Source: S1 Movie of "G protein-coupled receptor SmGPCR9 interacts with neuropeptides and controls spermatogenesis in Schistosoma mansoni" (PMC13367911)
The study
The authors use RNA interference in cultured adult worms to test what a G protein-coupled receptor gene, Smgpcr9, and two neuropeptide genes, Smnpp26 and Smnpp41, do. Couples are kept in vitro for 15 days with dsRNA and checked for body shape, motility, pairing and egg production.

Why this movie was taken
It is one of five clips, one per condition (three target genes, irrelevant ampR dsRNA, untreated). This one is the Smgpcr9 RNAi group at day 6: couples given two dsRNAs against different parts of the gene, 15 µg/mL each. In a couple, the female lies in a ventral groove of the male, the gynecophoral canal. The image is a single greyscale transmitted-light view, with no fluorescent marker. The frame interval, clip duration and scale are not given; there is no clock or scale bar. Some frames are repeats, and a computer mouse pointer is visible in part of the clip.

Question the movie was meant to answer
What do the body shape and movement of the couples look like after 6 days of this treatment?

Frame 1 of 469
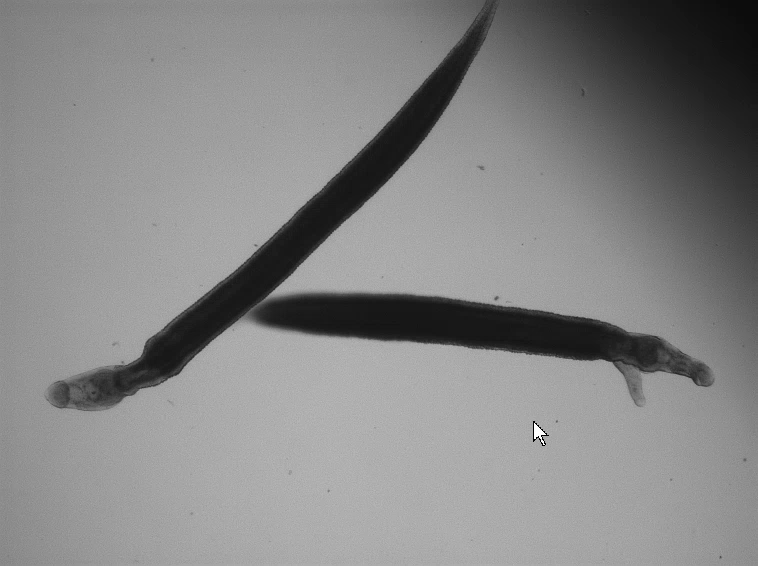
These are adult *Schistosoma mansoni*, flatworms that live paired in their host's blood vessels. The male folds the sides of his body into the gynecophoral canal that holds the slender female; oral and ventral suckers grip surfaces. Circular, longitudinal and dorsoventral muscles work against soft, fluid-filled tissue, so neural control of their balance sets both body length and movement. In isolated schistosome muscle fibres the flatworm neuropeptide YIRFamide triggers contraction, probably through a G protein-coupled receptor (PMC2919380). Here Smgpcr9 is the dsRNA target, and the clip asks whether couples still hold normal posture and move after six days; knockdown itself cannot be seen.

Two thick-bodied worms, probably the males, lie extended and nearly straight, without coils or tight bends. Their finely bumpy margins fit the tuberculate male tegument. The trunks block most of the light, as expected of thick, folded bodies with pigmented gut contents, so a female inside is hidden. Both translucent forebodies end in a rounded oral sucker, and one narrows sharply behind the head, suggesting local circular-muscle contraction. The other worm's forebody starts at a round, dark disc, most likely his ventral sucker. A pale, finger-like process emerges just behind it, where the canal opens, and ends in a small rounded cup: most likely a female's forebody, so this worm is probably a couple. One frame gives posture, not motility.

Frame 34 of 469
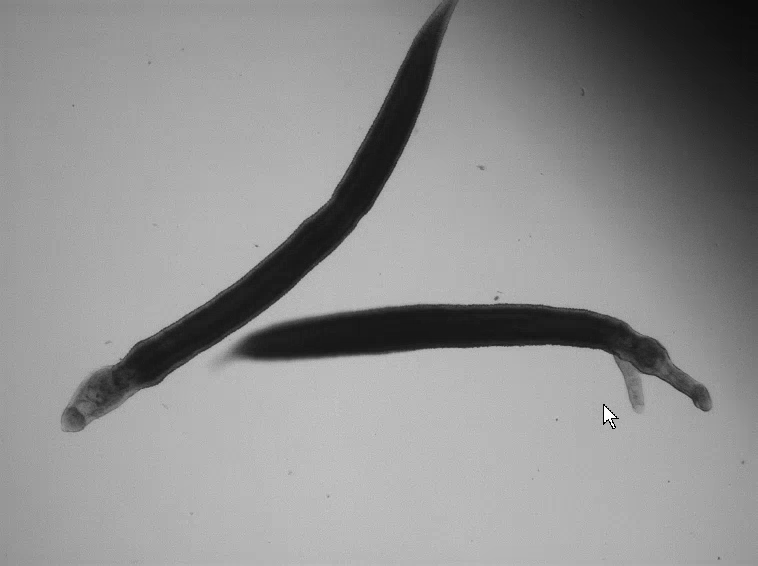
Both worms can still bend actively, so at day 6 their muscles contract in selected regions rather than being uniformly slack or locked. The first worm starts almost straight and folds at mid-body, its rear half swinging toward the concave side. The fold is sharpest by about frame 24, is held to about frame 32 and is just starting to open at the end. Longitudinal muscle on that side probably shortens while the opposite side yields. The narrow neck behind its head widens and shortens as the head turns, which supports the earlier reading of a local, reversible circular-muscle contraction.

The second worm at first moves mainly its forebody, which turns and becomes more slender. Its trunk arches only late, drawing the tail away from its neighbour and revealing a faint, thin tip, probably its own tail. The female's forebody swings but stays in place behind his ventral sucker.

Both trunks stay long throughout, although the first worm's tail reaches the edge of the field. This clip alone cannot link the movement to Smgpcr9 loss.

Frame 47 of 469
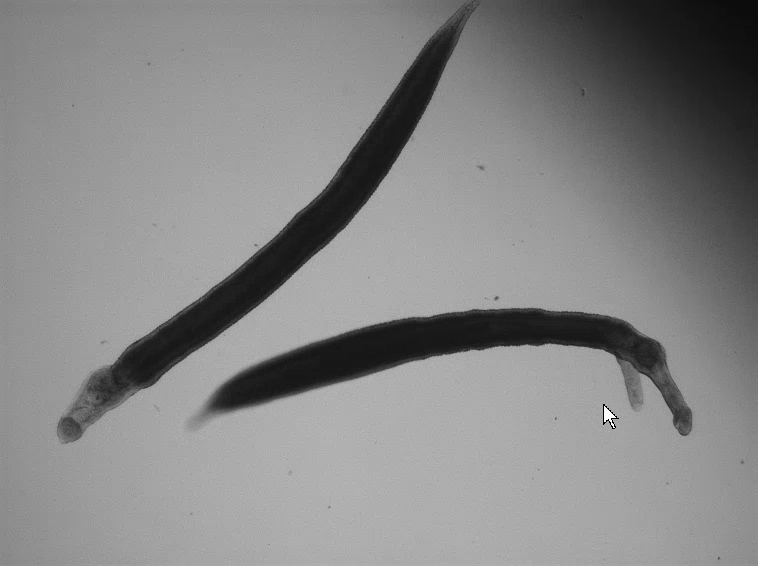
The two worms now do opposite things: one deepens its bend while the other undoes its own, so these bends can be made and released rather than being fixed. The second worm curls both ends toward the side where the female protrudes. Its tail sweeps quickly at first, then slows, while the forebody turns inward. Longitudinal muscle along the inner side is probably shortening. Since the female emerges from the ventral canal, this is a ventral flexion.

Later, the tail tip still creeps away from the trunk's front end and the front half of the trunk becomes slightly thinner. That fits circular muscle squeezing a soft, constant-volume body so that it lengthens, although rotation of the trunk could also make it look thinner.

The first worm's sharp mid-body fold opens into a shallow curve and its rear swings back outward, consistent with inner-side longitudinal muscle relaxing, opposing muscle pulling, or both. Its forebody lengthens slightly. Neither worm crawls away.

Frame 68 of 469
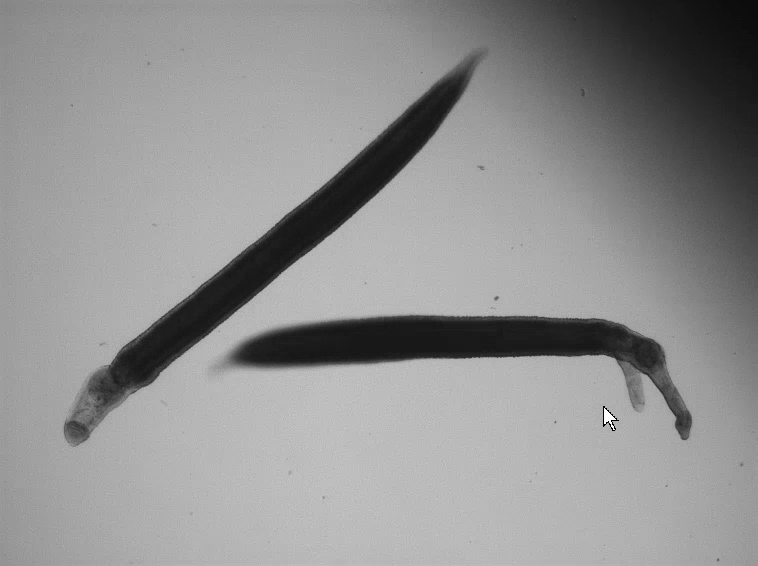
Both worms now release their trunk bends and straighten, so the second worm's deep curl was also a reversible muscle action. Its trunk changes from an arch to a nearly straight rod while the forebody stays hooked toward the side with the pale process, swinging out a little and then back in. Trunk and forebody muscles are therefore under at least partly separate control.

As the second worm straightens, mainly in the later part, its tail end draws back toward the head and mid-trunk becomes slightly thicker. This reverses the slow extension noted earlier and fits longitudinal muscle shortening a constant-volume body as circular muscle yields. The tail is out of focus, so tilt could account for some of the apparent shortening.

The first worm's remaining curve flattens steadily and its tail swings toward its neighbour. The tail blurs as it probably leaves the focal plane. The forebody barely moves, and neither worm travels.

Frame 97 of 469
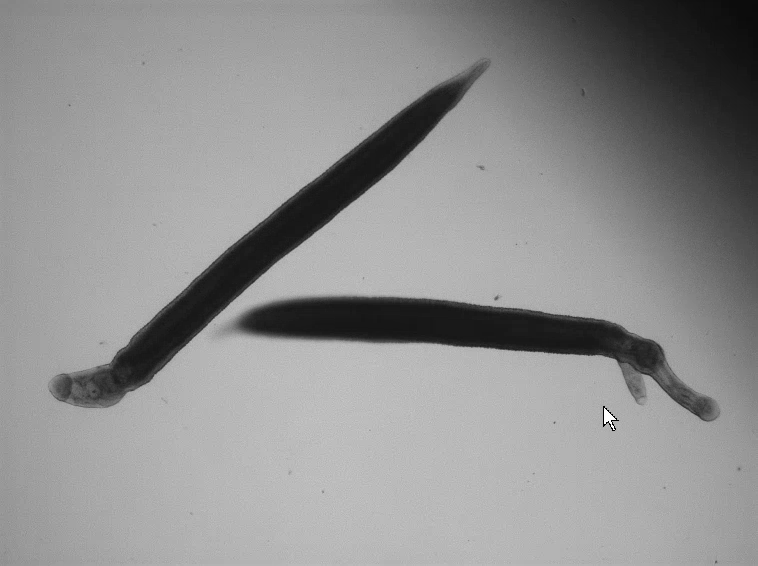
Activity now shifts to the forebodies while the trunks stay extended, strengthening the case that the two regions can be controlled separately. After a short pause, the first worm's forebody swings through line with its trunk and bends toward the opposite side. Probably the longitudinal muscle along one flank relaxes while the other flank's contracts. Its tail tip sharpens without much displacement, supporting the earlier idea that the blur came from leaving the focal plane.

The second worm's forebody begins to unbend at about the same time and reaches outward, roughly halving its hook relative to the trunk. Its oral sucker also looks broader and rounder, which could reflect muscular opening or simply a turn of the head. The rear trunk drifts slowly away from the side where the female protrudes, so part of this flexion is being released too. The female's forebody looks slightly shorter, perhaps from contraction or tilt.

Both worms are exploring with their heads without visibly attaching or crawling.

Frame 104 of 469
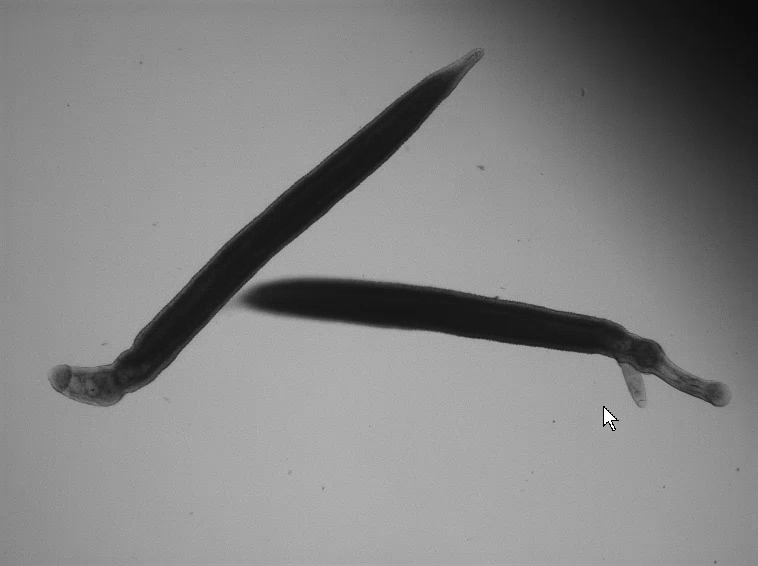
Both worms keep making small, regional adjustments of posture. The second worm goes on releasing its flexion: its forebody swings outward again, roughly halving the remaining hook, with a clear early step and smaller changes afterward. Its rear trunk moves further from the process-bearing side in the same period. Longitudinal muscle along the inner flank is probably yielding at both ends while the opposite flank may be pulling, although elastic recoil could also contribute.

The rear sweep brings the second worm's tail almost to the first worm's trunk, and the faint tip is lost from view. The blurred end prevents telling contact from overlap at different depths.

The first worm develops a slight S-curve: the front of its trunk shifts toward its neighbour as the tail tip moves the other way. Overall trunk length barely changes, which fits unequal contraction of the two flanks better than whole-body shortening. Its forebody stays turned, and neither worm crawls.

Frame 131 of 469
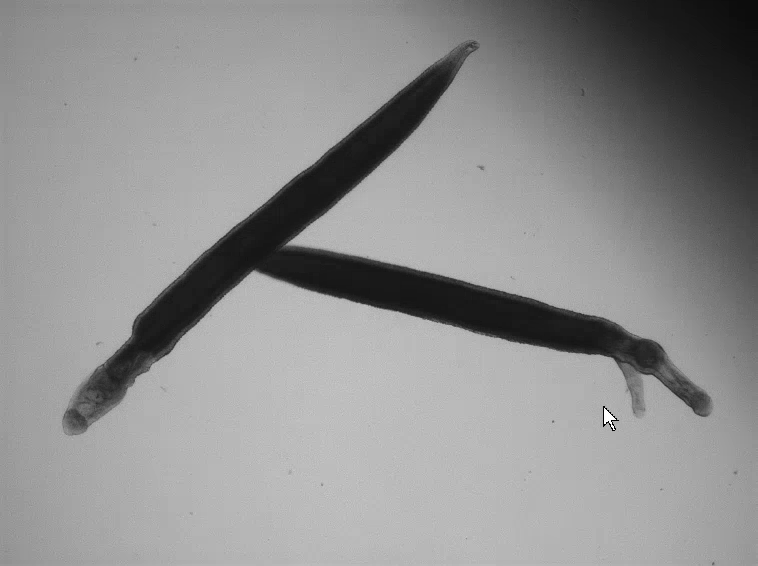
The first worm now realigns its forebody with its trunk and stretches it. The forebody's sideways bend is largely released, and by the end it is longer from trunk shoulder to oral sucker. The shoulder has meanwhile moved back toward the tail and the trunk is slightly shorter. Probably circular muscle extends the forebody while longitudinal muscle pulls the trunk up, further evidence of regional control, though tilt could contribute.

The second worm quickly re-hooks its forebody part-way toward the process-bearing side, then nearly holds it, so the previous release was not one-way. Its rear trunk keeps swinging the other way and comes into better focus until the tail overlaps the first trunk; actual contact remains uncertain. The process becomes longer and thinner, as a female stretching her forebody with her own circular muscle would.

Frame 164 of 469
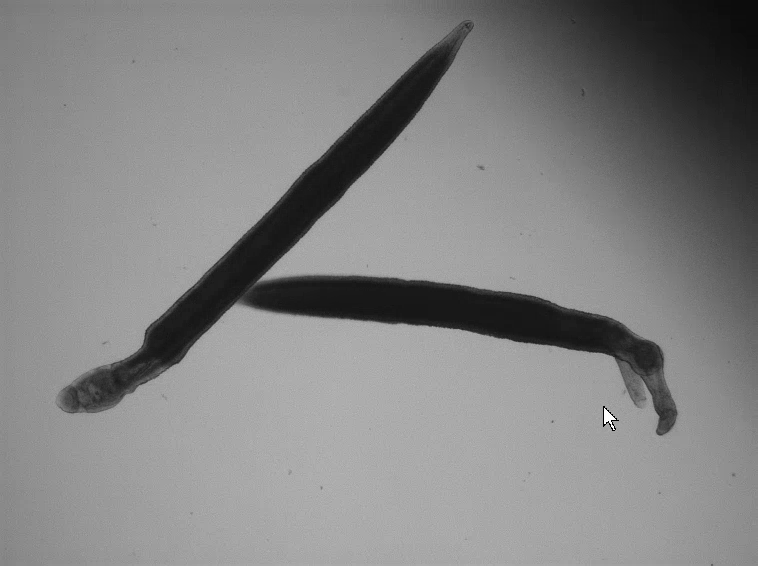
The second worm flexes again toward the process-bearing side, now at both ends, so its hook and arch are postures it can repeat. Its forebody swings inward first, and the oral sucker then curls the same way, probably because longitudinal muscle along that flank shortens from the neck toward the tip. Its rear trunk drifts slightly further outward, then reverses and sweeps back into a shallow arch. The blurred tail slides along its neighbour's trunk without visibly catching, though the two may lie at different depths.

The female's forebody becomes shorter and broader, reversing its earlier stretch and showing that she, too, contracts, although tilt could mimic it.

The first worm's trunk straightens and, after slight early thickening, narrows with little gain in length, so rolling or tighter folding of its sides is as plausible as circular-muscle squeezing. Its forebody stays nearly aligned, then bends late, away from its neighbour. Neither worm crawls away.

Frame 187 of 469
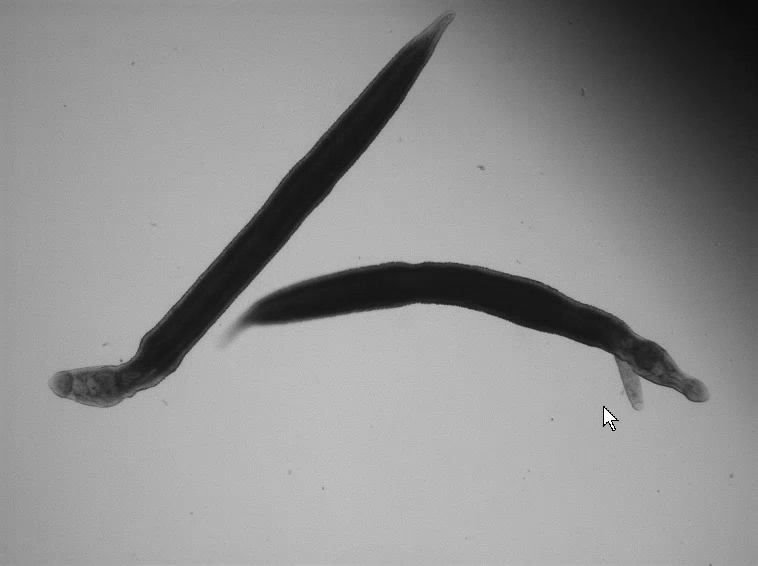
The second worm splits its movements again: its trunk bends toward the process-bearing side while its forebody, after staying hooked for most of the interval, swings outward quickly and uncurls its oral sucker near the end. Inner-flank longitudinal muscle is probably shortening in the trunk as its counterpart in the forebody yields, perhaps with help from the opposite flank. So the two ends need not flex together, despite the previous joint flexion.

The deepening arch carries the tail clear of its neighbour and exposes the faint tip again, so there was no lasting attachment. The process barely moves while the forebody swings, showing that it is not part of the forebody. It emerges near the front of the trunk, just behind the male's ventral sucker, as expected of a female leaving the canal.

The first worm bends its forebody further away from its neighbour while its extended trunk slowly pivots. Neither worm crawls away.

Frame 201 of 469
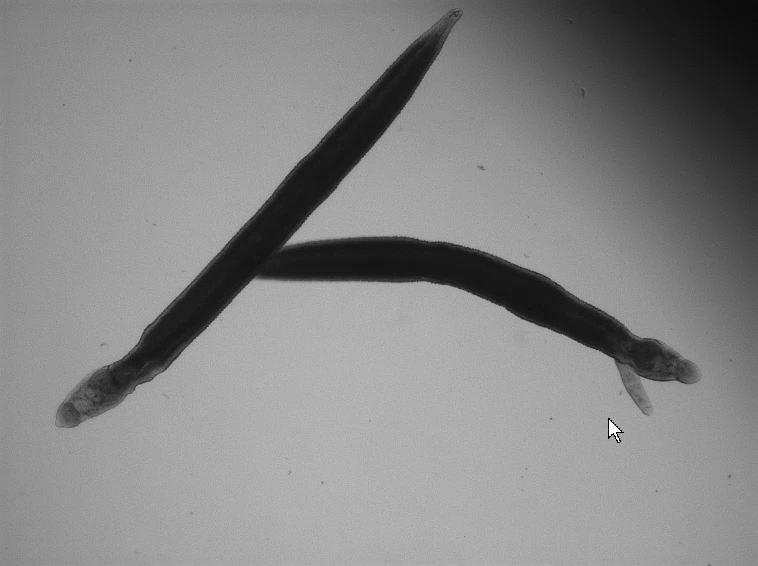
The second worm releases its trunk arch again while pulling in its forebody, so opposite ends of one body keep receiving different motor commands. Its rear trunk swings away from the process-bearing side until the tail overlaps its neighbour. The neighbour's trunk shows no dent or sideways push, which favours crossing at different depths, though light contact remains possible. Meanwhile the forebody swings further outward and becomes shorter and broader, mostly in the first half of the interval. Longitudinal muscle probably shortens it as circular muscle yields, though tilt could add to the effect. The female's forebody tips slightly headward as his swings the other way, so it is not simply carried along.

The first worm quickly swings its forebody back almost into line with its trunk, then nearly holds it. Inner-flank relaxation, pull from the other flank, or both could do this, making the outward bend another reversible posture. Its trunk stays extended, and neither worm crawls away.

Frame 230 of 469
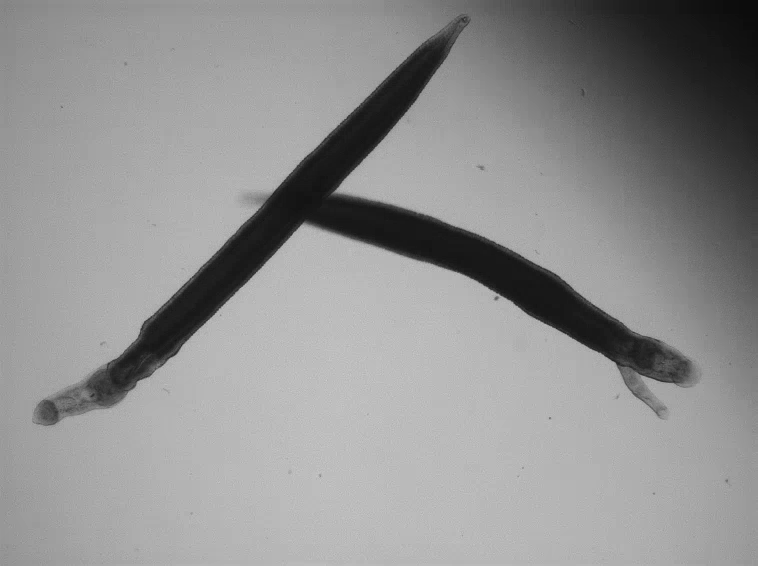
The second worm releases its trunk arch further while the first stretches its forebody, so regional movement continues in both. The second worm's rear trunk swings steadily away from the process-bearing side until its blurred tail emerges beyond its neighbour. The neighbour stays sharp and undented, strengthening the case that the bodies cross at different depths. Inner-flank longitudinal muscle is probably yielding, perhaps with opposite-flank pull or elastic recoil.

The first worm's forebody lengthens and narrows behind the oral sucker, mostly around mid-interval, as expected if circular muscle squeezes it forward. The second worm's forebody instead stays short, and the notch behind its sucker fades; sucker retraction or a turn of the head could explain this.

The female's forebody grows longer and thinner and bends along its own length, ending in a small cup much narrower than the male's oral sucker, probably her own oral sucker. Neither worm crawls away.

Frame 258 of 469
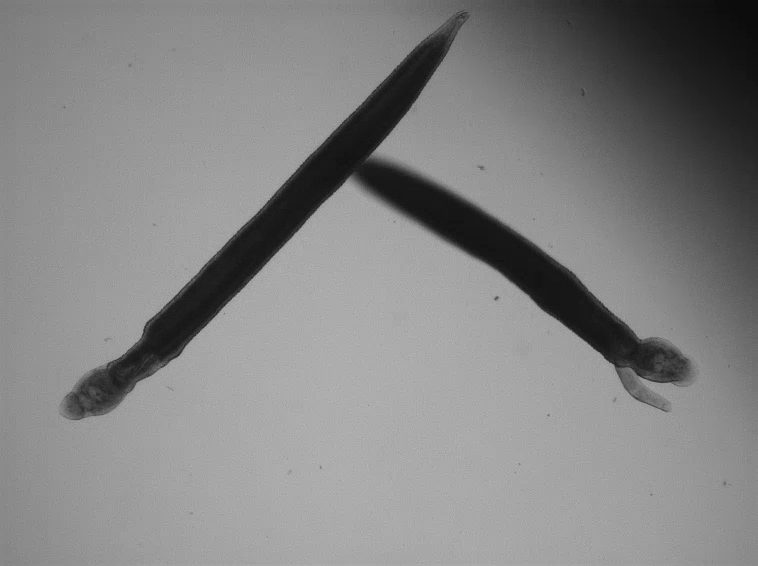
Both worms now shorten at the front, so the forebody extends and retracts repeatedly. The first worm undoes its recent stretch: its oral sucker draws back steadily early on, then the forebody rounds into a bulb while the trunk barely moves. Longitudinal muscle is probably contracting as circular muscle yields, pushing the soft tissue outward. The second worm's already short forebody also grows rounder late, with a clearer waist at the trunk, perhaps from local circular contraction.

The second worm's trunk straightens further as its rear swings away from the process-bearing side. The tail tip retreats across its neighbour, fastest at the end, until it no longer shows beyond it. The rear blurs progressively, so tilting out of focus probably adds to any real shortening. The neighbour is not dragged along, which argues against firm attachment.

The female's forebody bends more sharply toward the male's head, so she changes posture without him making a matching movement.

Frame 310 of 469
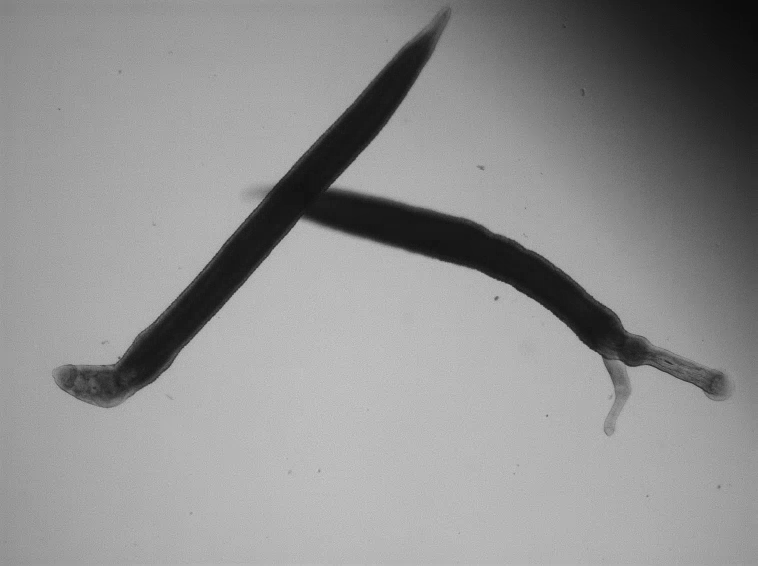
The second worm first continues to shorten, then reverses into a strong extension, so its compact, bulbous forebody was another temporary contraction. Its blurred tail withdraws clear of the neighbour, which is not dragged, then returns. Late on, the rear arches toward the process-bearing side and the tail emerges beyond the neighbour. Circular muscle is probably squeezing the trunk longer as inner-flank longitudinal muscle bends it; sharper focus suggests that less tilt contributes too. The forebody stretches in the later part into a thin tube between a distinct oral sucker at its tip and a round, dark disc at its base. The disc fits the male's ventral sucker, which shows as a bulge once the tissue ahead of it is squeezed thin.

The female's forebody swings from headward to tailward and kinks before the male's fully extends, so it moves independently. Its tip carries a small cup, narrower than the male's oral sucker.

The first worm bends its forebody away from its neighbour, losing its narrow neck, while its trunk lengthens slightly.

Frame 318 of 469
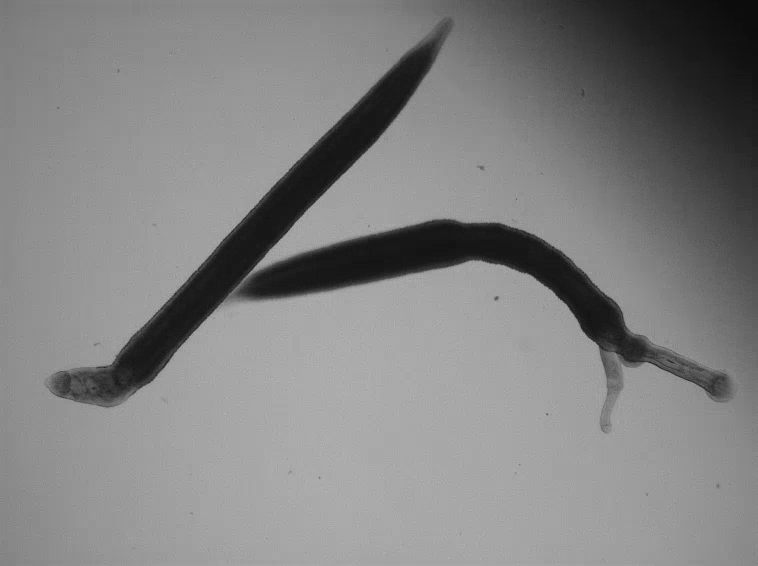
The second worm quickly turns its shallow arch into a marked mid-trunk bend, carrying its rear half toward the process-bearing side. The rear half stays nearly straight and swings as a unit, so the bending is concentrated at mid-body. Inner-flank longitudinal muscle is probably shortening mainly there, while tone elsewhere keeps the rear stiff. The tail slides along its neighbour toward that worm's head without dragging it, again arguing against attachment. The forebody stays thin, extended and almost still, so its extension can be held while the trunk bends.

The female's forebody partly loses its kink, with no matching movement of his, further support for independent control. A pale rim now shows beneath the disc at the base of the male's forebody, in front of her. This is probably the lip of his ventral sucker seen partly side-on.

The first worm extends its forebody slightly, while its tail tip draws back a little.

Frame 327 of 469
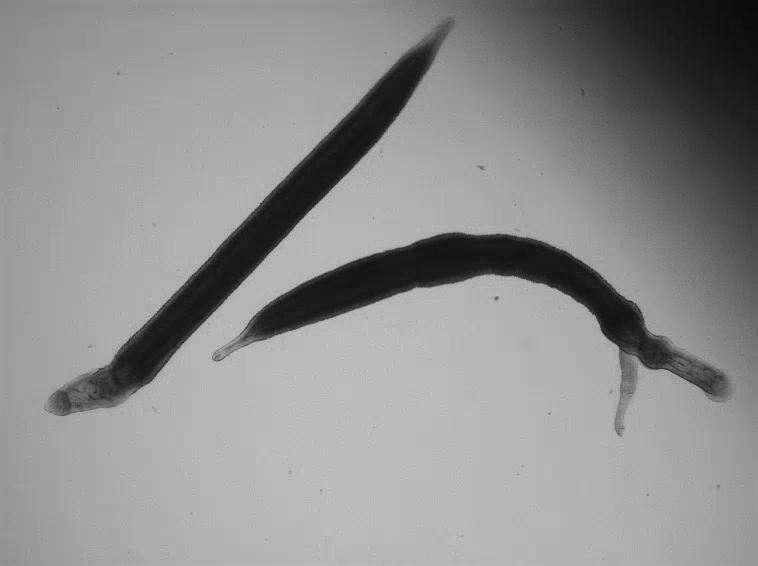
The second worm continues its flexion toward the process-bearing side, and the bend now spreads. Its rear half swings quickly at first and clears the neighbour without dragging it, then nearly stops, while the mid-trunk angle softens into a longer arch. Inner-flank longitudinal muscle is probably shortening over more of the trunk. The rear also comes into focus, so it has likely levelled out.

This exposes the tail end as a pale, narrow tube stepping abruptly from the dark trunk. It is probably the male's own tail behind the end of his opaque gut, drawn thin by circular muscle; the first worm's tail has the same clear tip, with a smoother taper.

Late on, the forebody shortens and thickens. Its sucker hardly moves while the trunk front advances toward it, as if longitudinal muscle pulled against an anchored sucker, though slight trunk lengthening could also contribute. The female's forebody shifts with its base and straightens. The first worm partly realigns its forebody with its trunk.

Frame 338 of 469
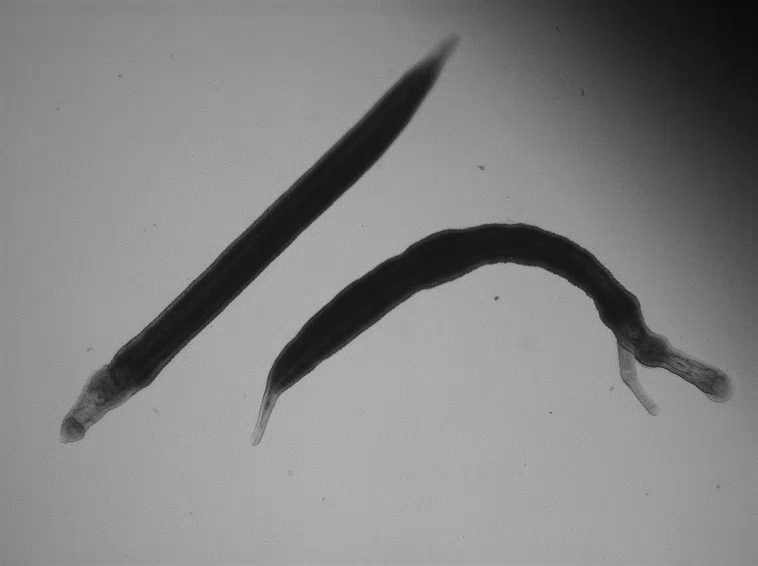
The second worm deepens its flexion toward the process-bearing side. After a near-pause its rear accelerates, and the curvature spreads from mid-trunk to the tail end, as expected if inner-flank longitudinal muscle is recruited progressively further back. The forebody stays extended and almost still, so the trunk again moves separately.

The pale tail turns further than the adjoining trunk and lengthens noticeably, so it is probably contractile and not just carried along, though a change in tilt could add length. Meanwhile the female's forebody, nearly fixed at its base, bends headward, starting at its free end, without a matching movement of the male's head. She is thus held at the canal's front opening yet free to search with her own head.

The first worm brings its forebody into line with its trunk, mostly early, and lengthens it slightly. Its tail tip draws headward a little, so the whole body is not simply extending.

